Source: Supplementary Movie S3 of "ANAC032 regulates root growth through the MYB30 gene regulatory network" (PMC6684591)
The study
The authors examine what ANAC032, a transcription factor gene that responds to hydrogen peroxide, does in the primary root of Arabidopsis thaliana seedlings, and whether another transcription factor, MYB30, is involved. They use lines in which ANAC032 is overexpressed or can be switched on with estradiol.

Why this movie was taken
To follow root elongation after estradiol is given, with and without functional MYB30. Roots of 5-day-old seedlings are on agarose medium with 5 µM estradiol. Three labelled panels are stacked: top, pXVE::YFP-ANAC032 in the myb30-2 mutant (three roots); middle, pXVE::YFP-ANAC032 in the wild-type Col-0 background (three roots); bottom, Col-0 without the construct (two roots). pXVE is the estradiol-inducible system; YFP-ANAC032 is ANAC032 fused to yellow fluorescent protein. Yellow is presumably the YFP signal and grey the transmitted-light image; the caption does not say. Fluorescence microscope, one image every 30 min for 20 h; printed clock 00:00 to 20:00 (h:min). Scale bar 500 µm.

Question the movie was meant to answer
How does root elongation over time compare among the three genotypes on estradiol?

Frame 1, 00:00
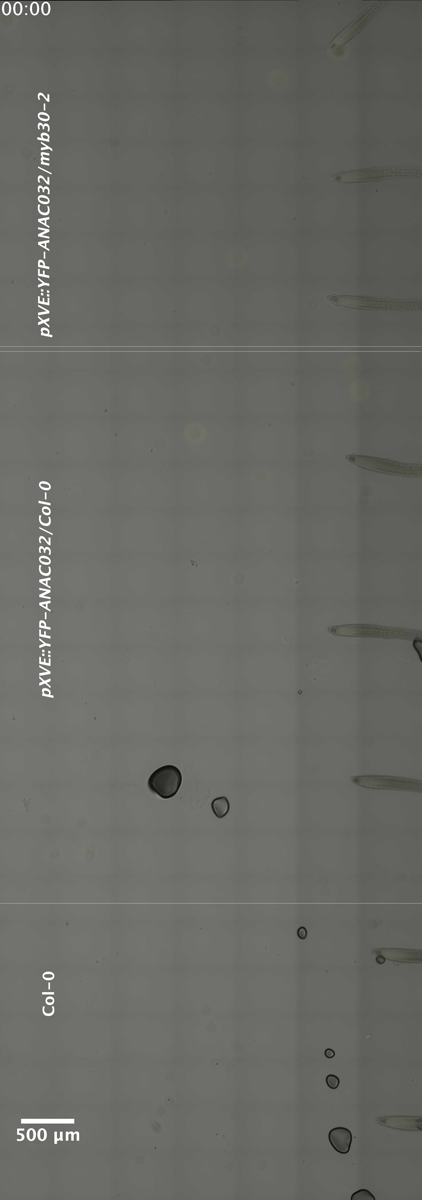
Each root grows from its tip. Stem cells and dividing daughters in the meristem supply new cells, which leave it shootward and then lengthen several-fold in the elongation zone as turgor stretches loosened walls. That expansion drives the tip, sheathed by its root cap, through the medium. In the two myb30-2 background roots enlarged here, the cap surrounds a dark spot, probably the starch-filled columella cells that sense gravity, with files of small meristem cells behind it.

In the pXVE lines, estradiol should activate the XVE protein, which then switches on YFP-ANAC032. Transcription, translation and fluorophore maturation take time, so both signal and any growth effect should lag. The experiment asks whether ANAC032 changes elongation and whether that needs MYB30; Col-0 without the construct controls for estradiol itself.

At 00:00 all eight tips look intact, and I see no distinct nuclear YFP signal. The faint tint in the roots also occurs in Col-0, so it is probably autofluorescence or background, and induction is not yet detectable. Only about the last 0.4–0.9 mm of each root is in view, and one myb30-2 background root lies obliquely. Because the tips start at different positions, growth must be judged from each root's own starting point. One frame says nothing yet about rate.

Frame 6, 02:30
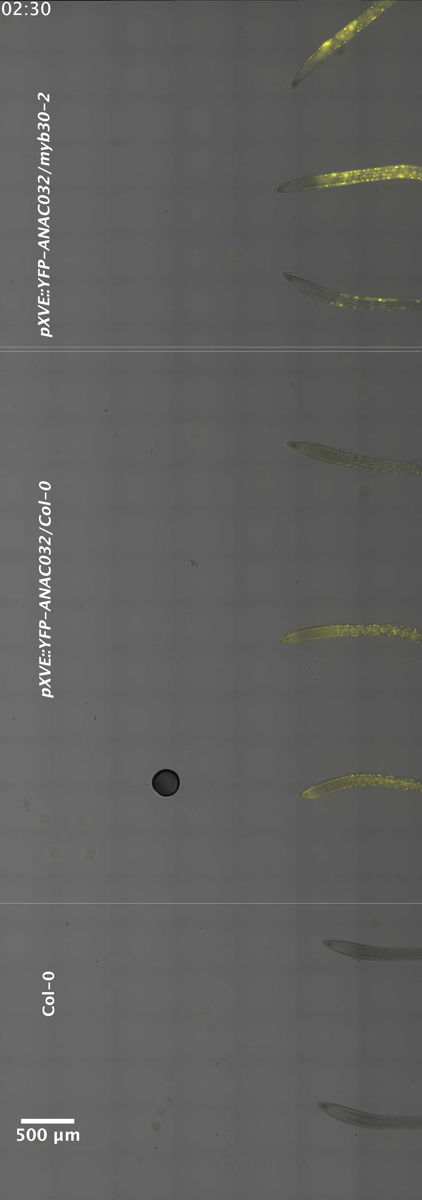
The pXVE roots have switched on YFP-ANAC032, but their growth has not yet visibly slowed. Signal is first faintly apparent around 01:00, is clear by 01:30 and keeps rising to 02:30, a lag that fits estradiol entry, XVE activation, protein synthesis and YFP maturation. Col-0 stays dark, so this is reporter signal rather than autofluorescence. Many cells show bright dots, probably nuclei, as expected for a transcription factor.

Signal is strongest shootward of the tip, though two roots in the Col-0 background also light up around the root cap. Induction is uneven: two myb30-2 background roots are brightest, the third is patchy, and one root in the Col-0 background is faint. ANAC032 dose therefore differs between roots.

All eight tips advanced roughly 0.45–0.6 mm, about 0.2 mm/h, with overlapping ranges among genotypes. Downstream genes have probably not yet altered cell expansion. Several tips curve, in different directions, so I would not attribute this to ANAC032.

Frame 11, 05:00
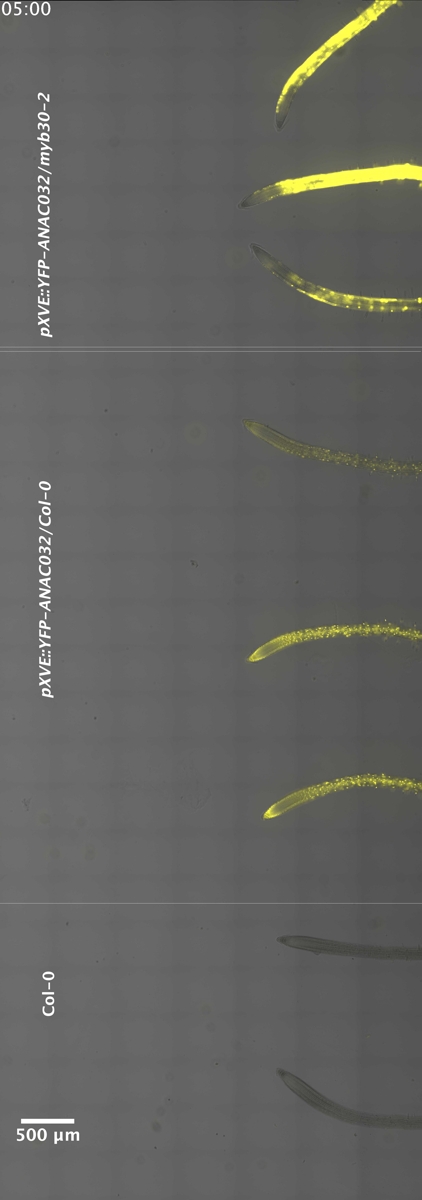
The strongly induced roots begin to grow more slowly, in both backgrounds, as YFP-ANAC032 accumulates. All eight roots still elongate, each tip gaining about 0.37-0.51 mm over the interval, but by its last half hour the two brightest myb30-2 background roots and the two brighter roots in the Col-0 background are down to about 0.09-0.14 mm/h, against about 0.15-0.18 mm/h in Col-0 without the construct. Col-0 has itself come down from about 0.2 mm/h, so shared imaging or medium conditions contribute and the extra slowing is still small. ANAC032 is probably beginning to act, about three hours after its signal became detectable.

The distribution of the protein now differs more sharply between backgrounds. In myb30-2, two roots become intensely bright shootward of the tip; saturation hides the individual nuclei in one. The third stays mosaic, and the brightest root's tip, including much of the meristem, remains dim. Two roots in the Col-0 background instead brighten at the cap while keeping punctate, probably nuclear signal behind it; the third remains faint. Uneven XVE or transgene expression probably explains this, so the genotypes are not receiving equal ANAC032 doses in the same cells. No MYB30-dependent difference is visible.

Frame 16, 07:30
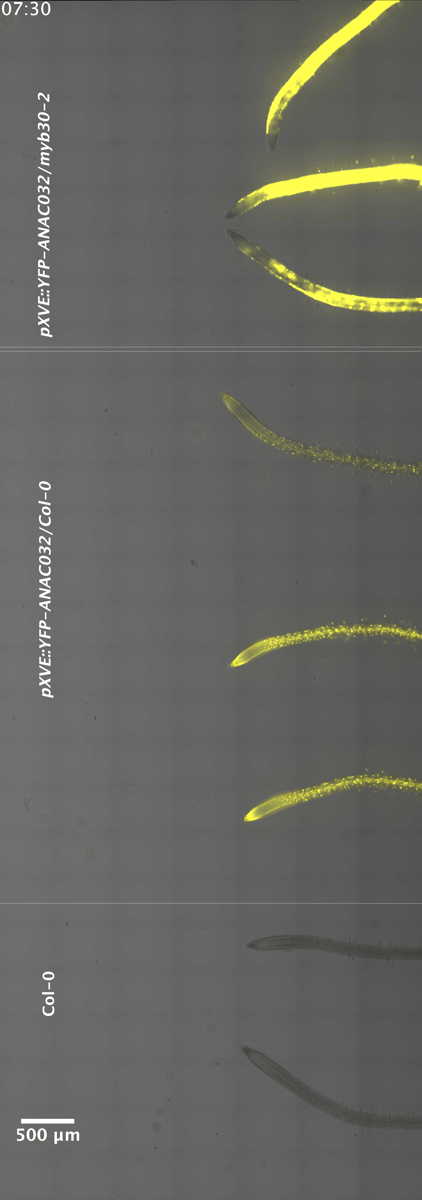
The strongly induced roots now fall clearly behind, which fits YFP-ANAC032 slowing elongation after a lag. The two brightest myb30-2 background roots gain only about 0.17-0.21 mm in 2.5 h, and the two brighter roots in the Col-0 background about 0.17-0.19 mm. Col-0 without the construct has also slowed since the first hours but still gains roughly 0.3-0.4 mm, so estradiol, medium or illumination alone cannot account for all of the slowdown.

Dose seems to matter, but where the protein sits matters more than total brightness. The mosaic myb30-2 root is by now far brighter in its mature part than the two brighter roots in the Col-0 background, yet it grows faster (about 0.27 mm). Within roughly 0.1-0.3 mm of its tip it carries little YFP, much like the faint root in the Col-0 background, which keeps pace with Col-0 (about 0.33 mm). All four slow roots carry more signal there, although the extreme tips of the myb30-2 roots stay dim.

Direct or indirect ANAC032 targets are probably restraining cells in the growing zone, by limiting expansion, division or both; the movie cannot separate these. Because roots slow in both backgrounds, MYB30 does not look essential for early inhibition, but unequal induction and few roots prevent a fair comparison.

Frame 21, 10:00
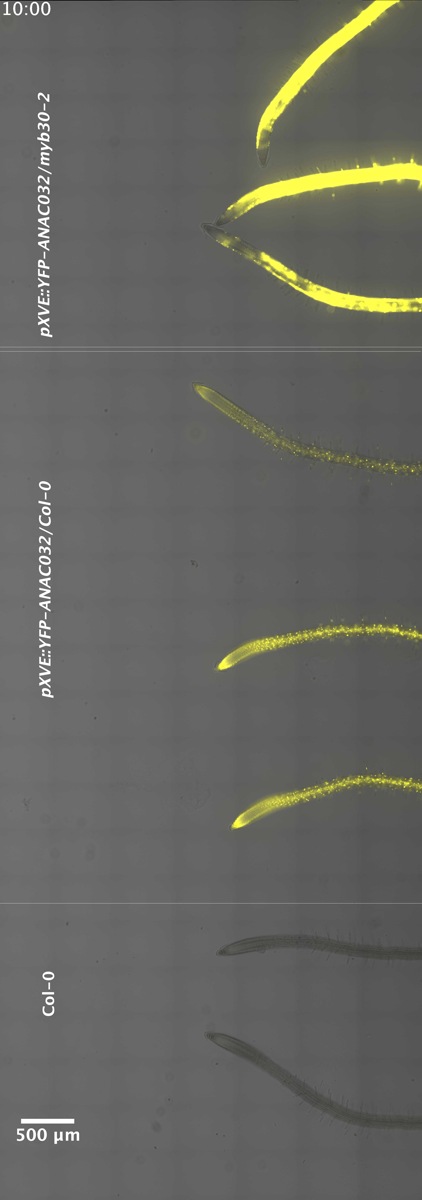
The strongly induced roots remain in a slow-growth state rather than recovering, while Col-0 without the construct keeps elongating. The two brightest myb30-2 background roots gain about 0.13-0.18 mm in 2.5 h, and the two brighter roots in the Col-0 background about 0.13-0.14 mm, against about 0.29-0.36 mm in Col-0. The faint root in the Col-0 background now sits at the low end of that range (about 0.28 mm), and the mosaic myb30-2 root is intermediate (about 0.24 mm) although its mature tissue is saturated with signal. Its dimmer growing tip still fits a dose effect exerted there.

The mosaic root's bright patch serves as a rough tissue landmark: its tip pulls away from the patch, so cells between them are probably still expanding. Two myb30-2 tips have met since about 09:00, and contact may hinder the slower one, though it slowed hours earlier.

Sustained YFP-ANAC032 probably keeps cell expansion low, perhaps also reducing meristem output. Both backgrounds respond, so nothing yet shows a requirement for MYB30. The extra YFP in the two brightest myb30-2 roots lies mostly in mature tissue that no longer elongates, so it need not mean a stronger growth-limiting dose.

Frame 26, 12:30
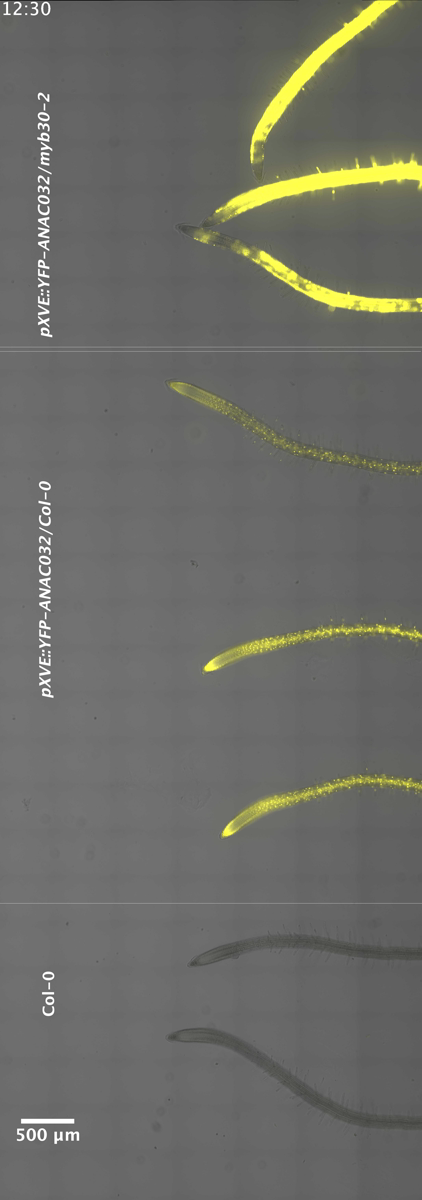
The induced roots have settled at a slow, roughly constant growth rate: elongation is restrained but not stopped. The two brightest myb30-2 background roots gain about 0.12-0.15 mm in 2.5 h and the two brighter roots in the Col-0 background about 0.12-0.14 mm, while Col-0 without the construct gains about 0.29-0.36 mm. The faint root in the Col-0 background (about 0.24 mm) has dropped below both Col-0 roots, so a low dose of ANAC032 probably restrains growth too, only later and less.

The mosaic root (about 0.24 mm) shows where growth persists. Its YFP patch near the tip travels almost as far as the tip, whereas the bright tissue farther shootward hardly moves, so most lengthening occurs between them. If the patches mark the same cells, this is the elongation zone.

Sustained ANAC032 probably limits how fast or how far cells expand there, though fewer cells leaving the meristem could look the same. Matching slow rates in both backgrounds still give no sign that MYB30 is required, with unequal, differently placed induction still limiting the comparison.

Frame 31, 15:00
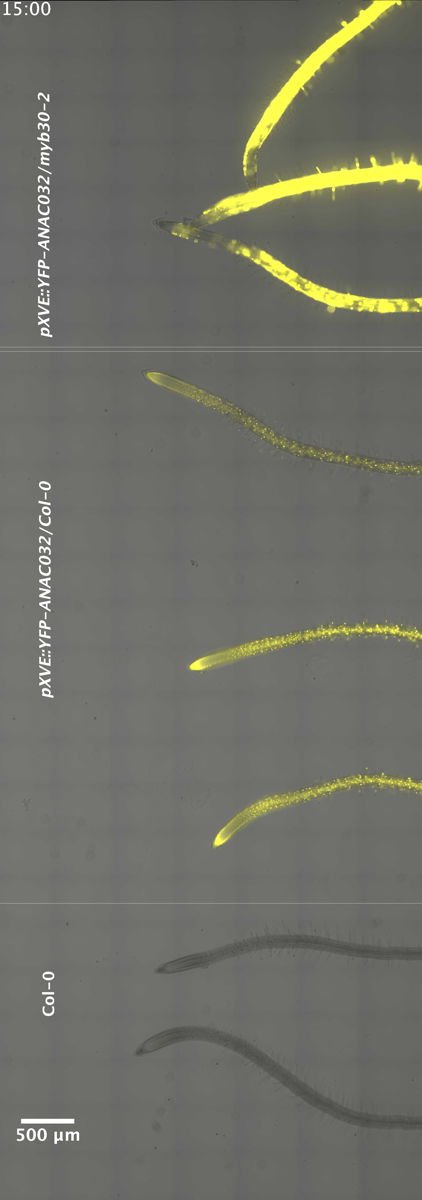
The strongly induced roots hold their slow, steady growth. Over 2.5 h the two brightest myb30-2 background roots gain about 0.13 mm and the two brighter roots in the Col-0 background about 0.12-0.13 mm, against about 0.31-0.35 mm in Col-0 without the construct. The faint root in the Col-0 background holds at about 0.24 mm, still below Col-0, and the mosaic myb30-2 root at about 0.22 mm.

In the two brighter roots in the Col-0 background, tissue with distinct, probably nuclear YFP stays nearly in place while the dimmer stretch behind the cap lengthens, and signal in the zone some 0.3-0.5 mm from the tip falls. The meristem and elongation zone are therefore still adding length, with less YFP-ANAC032 in the newer tissue, yet growth does not recover.

That new tissue also looks different: in these two roots the first visible root hairs lie about 1.1-1.2 mm behind the tip and the hair-bearing region has hardly advanced, whereas in Col-0 hairs follow the tip at about 0.7-0.8 mm. Epidermal cells formed under ANAC032 probably fail to grow hairs, or grow them late. Hairs still appear on the two brightest myb30-2 roots. The upper of these tips touches its neighbour from about 14:00 without slowing. Similar slowing in both backgrounds still gives no sign that MYB30 is required for it.

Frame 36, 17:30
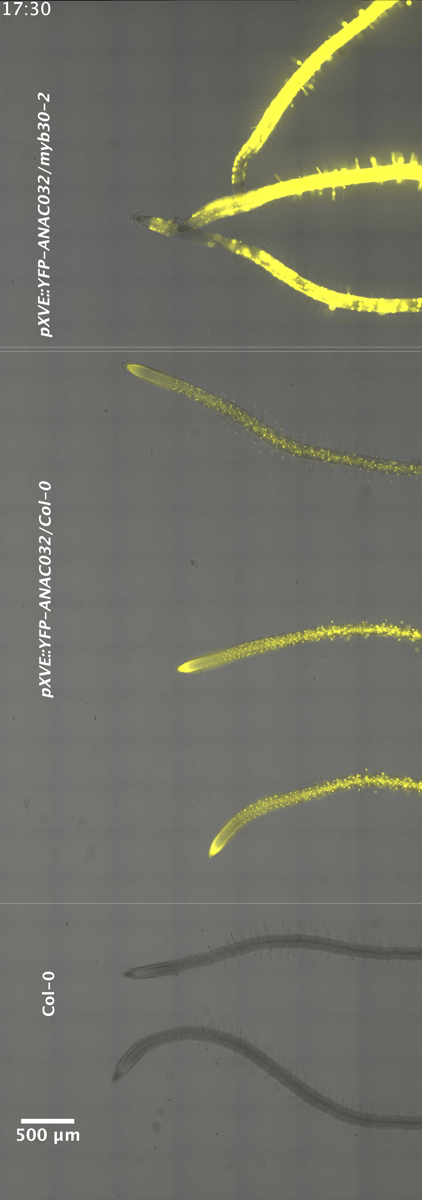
The two growth states persist: induced ANAC032 keeps roots slow without stopping them, and intermediate roots remain in between. Over 2.5 h the two brightest myb30-2 background roots gain about 0.10-0.15 mm and the two brighter roots in the Col-0 background about 0.10-0.11 mm, slightly less than before, against about 0.31-0.33 mm in Col-0 without the construct. The faint root in the Col-0 background falls again, to about 0.21 mm, and its root-hair region, which had followed the tip, is now hardly advancing either. That supports a delayed effect of low ANAC032 on both elongation and hair formation.

In the mosaic myb30-2 root (about 0.22 mm), the patch behind the tip again travels with it, while a few cells in the dim gap light up and stay nearly in place. Those cells have probably left the elongation zone and are accumulating YFP-ANAC032 late, when little elongation is left to restrain. That could explain this root's milder inhibition.

The upper myb30-2 tip now overlaps its neighbour and the second tip lies across the mosaic root. The upper one has not slowed since contact, so touching does not explain its slow growth. MYB30 still does not appear necessary for slowing.

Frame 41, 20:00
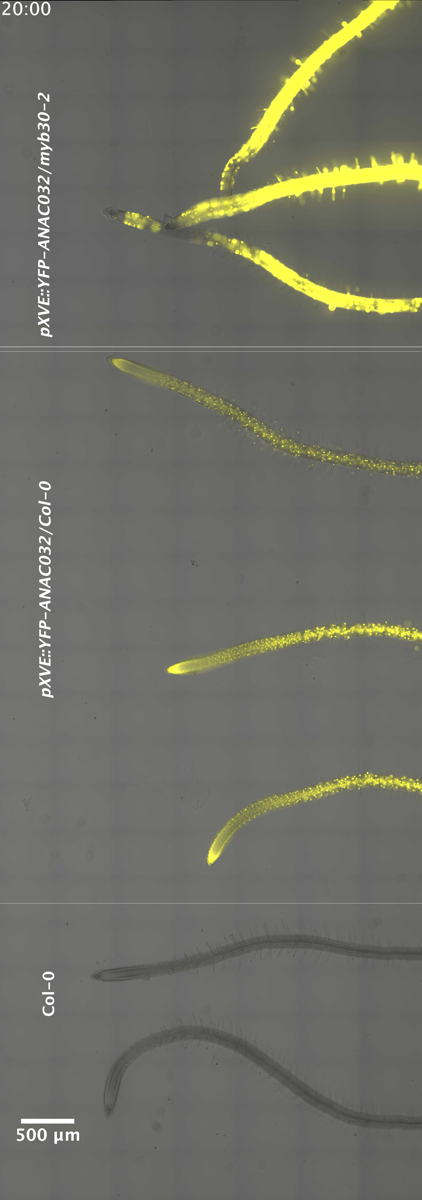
Roots in the Col-0 background carrying the construct go on losing speed, while the myb30-2 roots hold theirs. Over 2.5 h the two brighter roots in the Col-0 background gain only about 0.07-0.09 mm and the faint one about 0.15 mm, half of Col-0 without the construct (about 0.30-0.33 mm); all three have dropped since 15:00. The two brightest myb30-2 roots still gain about 0.12-0.13 mm and the mosaic one about 0.26 mm. Low ANAC032 therefore probably delays the restraint more than it limits it.

The mosaic root's tip patch is stretching, its trailing end lagging the leading end, so some YFP-positive cells are probably elongating, while lit cells farther shootward stay put.

In the growing zone, about 0.1-0.5 mm from the tip, myb30-2 roots now carry roughly as much YFP as the brighter roots in the Col-0 background, yet grow somewhat faster. Hairs also begin about 0.7-0.9 mm from the tip in the two brightest myb30-2 roots, near the Col-0 distance, but only about 1.2-1.4 mm back in the brighter roots in the Col-0 background. So slowing does not strictly need MYB30, but part of the later response might. The cap is bright only in the Col-0 background, saturation limits dose comparison, roots are few, and a construct-free myb30-2 control is missing, so partial dependence stays unresolved.

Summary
Root tips advance because the meristem supplies cells that lengthen in the elongation zone. At 00:00 no induction was detectable. Estradiol switched on YFP-ANAC032 in both pXVE lines by about 01:00–01:30, with probably nuclear signal in many cells, while Col-0 stayed dark. Until 02:30 all eight roots grew at about 0.2 mm/h. All then slowed, Col-0 to about 0.11–0.15 mm/h, but the four strongly induced roots slowed more: they were slightly behind by 05:00, gained about half as much as Col-0 by 07:30, and grew at about 0.05–0.06 mm/h from 10:00 to 15:00 without stopping. After 15:00 the construct-carrying roots in the Col-0 background slowed further, the two brighter ones to about 0.03–0.04 mm/h, while the myb30-2 roots did not. Growth followed YFP near the tip better than total brightness: the mosaic myb30-2 root, saturated in mature tissue but dim near its tip, stayed intermediate. In it, most lengthening occurred between the tip patch and nearly stationary tissue farther shootward. ANAC032 probably restrains growth there, directly or through its targets; expansion and meristem output were not separated.

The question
Partly answered. Col-0 without the construct elongated most, about 2.7–3.2 mm in 20 h. Strongly induced roots gained about 1.6–1.7 mm in the Col-0 background and 1.7–1.9 mm in myb30-2; the faint root in the Col-0 background gained about 2.5 mm and the mosaic myb30-2 root about 2.3 mm. Construct-carrying and Col-0 roots grew alike to 02:30, began to part by 05:00 and separated clearly by 07:30. ANAC032 induction thus slows elongation, and functional MYB30 is not strictly required for the early slowing. Partial dependence is unresolved. In the last 5 h all three construct-carrying roots in the Col-0 background lost speed and none of the three myb30-2 roots did so clearly, which would fit it; MYB30 targets are known to reduce cell elongation (PMC6284570). But induction differs in level and place, roots are few, some touch, and there is no construct-free myb30-2 control.

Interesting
First, the faint root in the Col-0 background stayed near Col-0 until about 10:00, then fell to half the Col-0 rate by 20:00. Low ANAC032 may act cumulatively, delaying restraint. Moderate confidence, one root. Test: an estradiol dose series with nuclear YFP measured alongside growth.

Second, YFP marks the cap and tip in the Col-0 background, whereas myb30-2 tips stay dim or mosaic. Differences in transgene insertion or silencing seem likelier than MYB30 regulation. The pattern is clear, the cause uncertain. Test: cross one insertion into both backgrounds, then drive ANAC032 in separate tip tissues.

Third, the two brighter roots in the Col-0 background almost stopped making visible root hairs after induction. By 20:00 their first hairs lay about 1.2–1.4 mm behind the tip, against 0.7–0.8 mm in Col-0 and about 0.7–0.9 mm in the two brightest myb30-2 roots; the faint root's hair region stalled later. In the companion movie, peroxide-treated roots also look nearly hairless beside controls. ANAC032 may block hair outgrowth, perhaps with MYB30's help, or the brighter cap and tip in the Col-0 background may matter. Moderate confidence for the missing hairs, low for the cause. Test: score hair initiation, hair length and epidermal cell length at matched ANAC032 levels in both backgrounds, with uninduced controls.

